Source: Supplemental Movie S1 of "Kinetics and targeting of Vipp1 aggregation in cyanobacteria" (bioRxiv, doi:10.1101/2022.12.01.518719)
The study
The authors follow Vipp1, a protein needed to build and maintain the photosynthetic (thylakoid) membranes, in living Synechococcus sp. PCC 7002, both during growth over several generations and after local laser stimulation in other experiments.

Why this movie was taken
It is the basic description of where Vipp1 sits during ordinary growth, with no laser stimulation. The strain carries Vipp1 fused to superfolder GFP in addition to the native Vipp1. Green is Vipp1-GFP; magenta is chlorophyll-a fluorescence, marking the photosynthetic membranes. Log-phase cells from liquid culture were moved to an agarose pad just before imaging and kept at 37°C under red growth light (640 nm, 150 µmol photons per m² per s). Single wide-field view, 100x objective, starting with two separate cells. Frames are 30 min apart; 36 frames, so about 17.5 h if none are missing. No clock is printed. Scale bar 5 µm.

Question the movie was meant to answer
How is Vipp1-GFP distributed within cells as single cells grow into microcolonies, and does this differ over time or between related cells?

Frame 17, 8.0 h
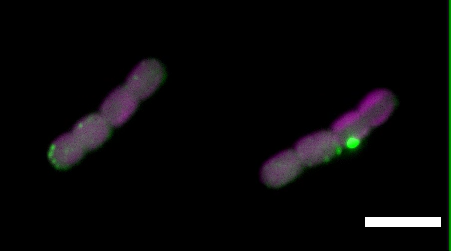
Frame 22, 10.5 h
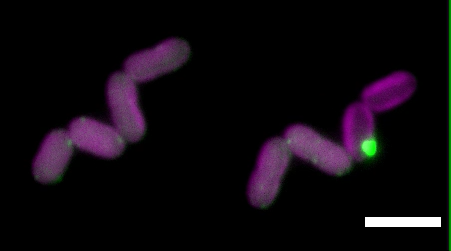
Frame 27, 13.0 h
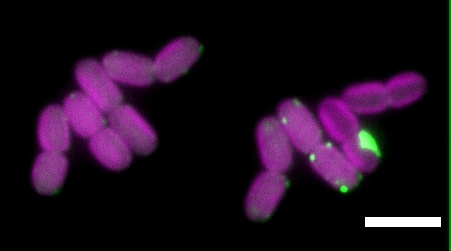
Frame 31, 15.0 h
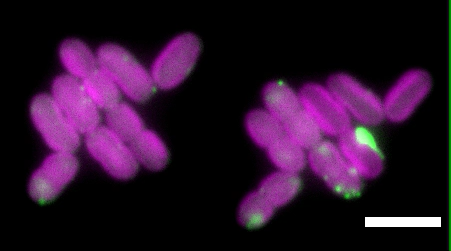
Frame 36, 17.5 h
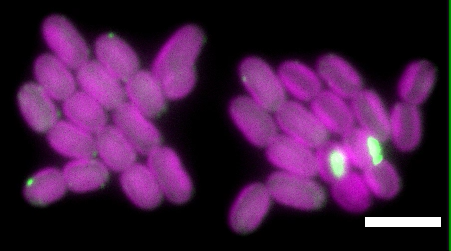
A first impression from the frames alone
Vipp1 collapses into one giant assembly within 30 min, twice, in dividing cells. Frames show dispersed Vipp1-GFP and puncta replaced between consecutive frames by a single very bright body (7.5 to 8.0 h, then 15.0 to 15.5 h). Each time the rest of the still-joined mother dims, including the half across the division plane. Both bodies persist to the end of the movie. Ordinary puncta in the same cells fade within about 30 min, so this looks like a different, nearly irreversible state, reached without any deliberate stimulus. Inference: assembly passed a point of runaway growth, through aggregation or at a damaged membrane patch. Both events fall close to the start of constriction and on one side of it, so they create unequal sisters. Two events cannot establish a link to the cell cycle.

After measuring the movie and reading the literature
Cell's Vipp1 gathers into one lasting body
In two related cyanobacterial cells in one movie, most of a tagged membrane-repair protein gathers into one large lasting body and leaves the rest of the cell nearly empty, as the source paper already shows and attributes to membrane damage.

What cannot be tested comes first. This movie has no marker for membrane damage, septum closure or aggregation, and one frame every 30 min. Cause and mechanism are inferred.

Vipp1 maintains thylakoid membranes. In two cells of one family (2 of 15 labelled cells, none in the left family), most Vipp1-GFP gathers into one large body. The bodies appear between 7.5 and 8.0 h and between 15.0 and 15.5 h, and both last to the end. Unclipped Movie S2 shows the same spikes.

The first event is far outside normal variation. Among 75 frame-to-frame steps of cells or half-cells, the three largest losses all belong to this mother; 36 of 36 left-family steps stay between 0.85 and 1.09. The body appears in one interval, but the far half empties over 30-60 min (medians 88, 38, 8, 4). The mother has a clear waist. Approximate sums need no new protein.

The second event differs. A polar cluster in cell i grew through six frames, then vanished as the body formed in the opposite half. That fits competition between sites better than a sudden collapse, and contradicts puncta always fading within 30 min. Here the sums go the other way: more signal afterwards than before, though clipping prevents a verdict. No clear, deepening constriction is seen. A link to division therefore rests on one of two events.

Recruitment to a damaged site is the best explanation, at about 55%. A 405 nm pulse produces one dominant site in minutes, and in Movie S4 a second site rises as the first falls. But that site releases within 42 min while these bodies last 2 and 9.5 h; mid-cell signal only halves in S4 and does not fall in S3. Cell c's odd chlorophyll rim was present hours earlier but was relaxing, and may be tilt. Runaway aggregation of the extra tagged copy remains a serious rival, at about 35%.

The source paper already reports the phenomenon: near-total accumulation, long persistence, depleted sister, slow recovery and the contrast with transient puncta. Fig. 1A-B show both bodies. All three figures were viewed, and the supplement was searched. Of other papers opened, PMC4297356 has stress-induced small Vipp1 puncta, PMC13351666 condensates and PMC4061010 one-sided inheritance in yeast. Only details are left as new: the emptying time, a rough balance for one event, and the polar-cluster prelude in the other. Interest is low.

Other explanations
(a) Runaway aggregation or condensation of the tagged, extra copy (pccmK2 promoter) without membrane damage: about 35%. For: persistence, continued growth, both events in the family that began richest (213k against 113k green), and growth of a polar cluster beforehand in cell i. Against: median green in cell c's halves fell over the 1.5 h before event 1 (112 to 88 and 89 to 79, frames 14-16); the paper states no effect of the insertion on growth. 
(b) Imaging light or pad as sole cause: about 5%. Left family imaged identically, 0 events, but it holds less Vipp1-GFP. It could also be what causes the damage. 
(c) New synthesis: unlikely for event 1; open as a contribution in event 2. About 3% as the main cause. 
(d) Display, focus or clipping artefact: under 2%; Movie S2 is unclipped and 36 of 36 left-family steps are steady. 
(e) Triggered by constriction: untested; 1 clear waist in 2 events, about 5%.

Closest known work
Nearest: source preprint 10.1101/2022.12.01.518719 (no PMC id; opened): same events, same damage reading. Left as new: only timing, rough balance and the polar-cluster prelude. 
PMC4297356 (opened, passages): Vipp1-GFP coalesces within minutes of high light into many small puncta of about 100-300 molecules, and free GFP does not; the passages read show no giant body or unequal inheritance. 
PMC13351666 (opened, passages): Vipp1/IM30 condensates in vitro, salt-stress puncta in cells, and it cites bundled filaments on strong overexpression in tobacco; supports rival (a). 
PMC4061010 (opened, passages): fission yeast aggregates fuse into one unit inherited by one sister, the other born clean; different protein and organism. 
PMC7350238 (search result only): IM30 binding linked to proton leakage.

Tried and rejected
Movie S2 heights: perspective plot, used only to confirm and rank. Clipped-Gaussian body mass: scatters (58k-80k, frames 18-22), so only 'no excess' in event 1 is kept; event 2 gave an apparent excess and is left open. Body outside the cell: rejected for channel offset. Chlorophyll rim as common predictor: clear in 1 of 2 mothers. Bright chlorophyll by the second body (frames 33-36): abutting cells may add light. Movie S3 onset: repeated first/last frame, not usable.

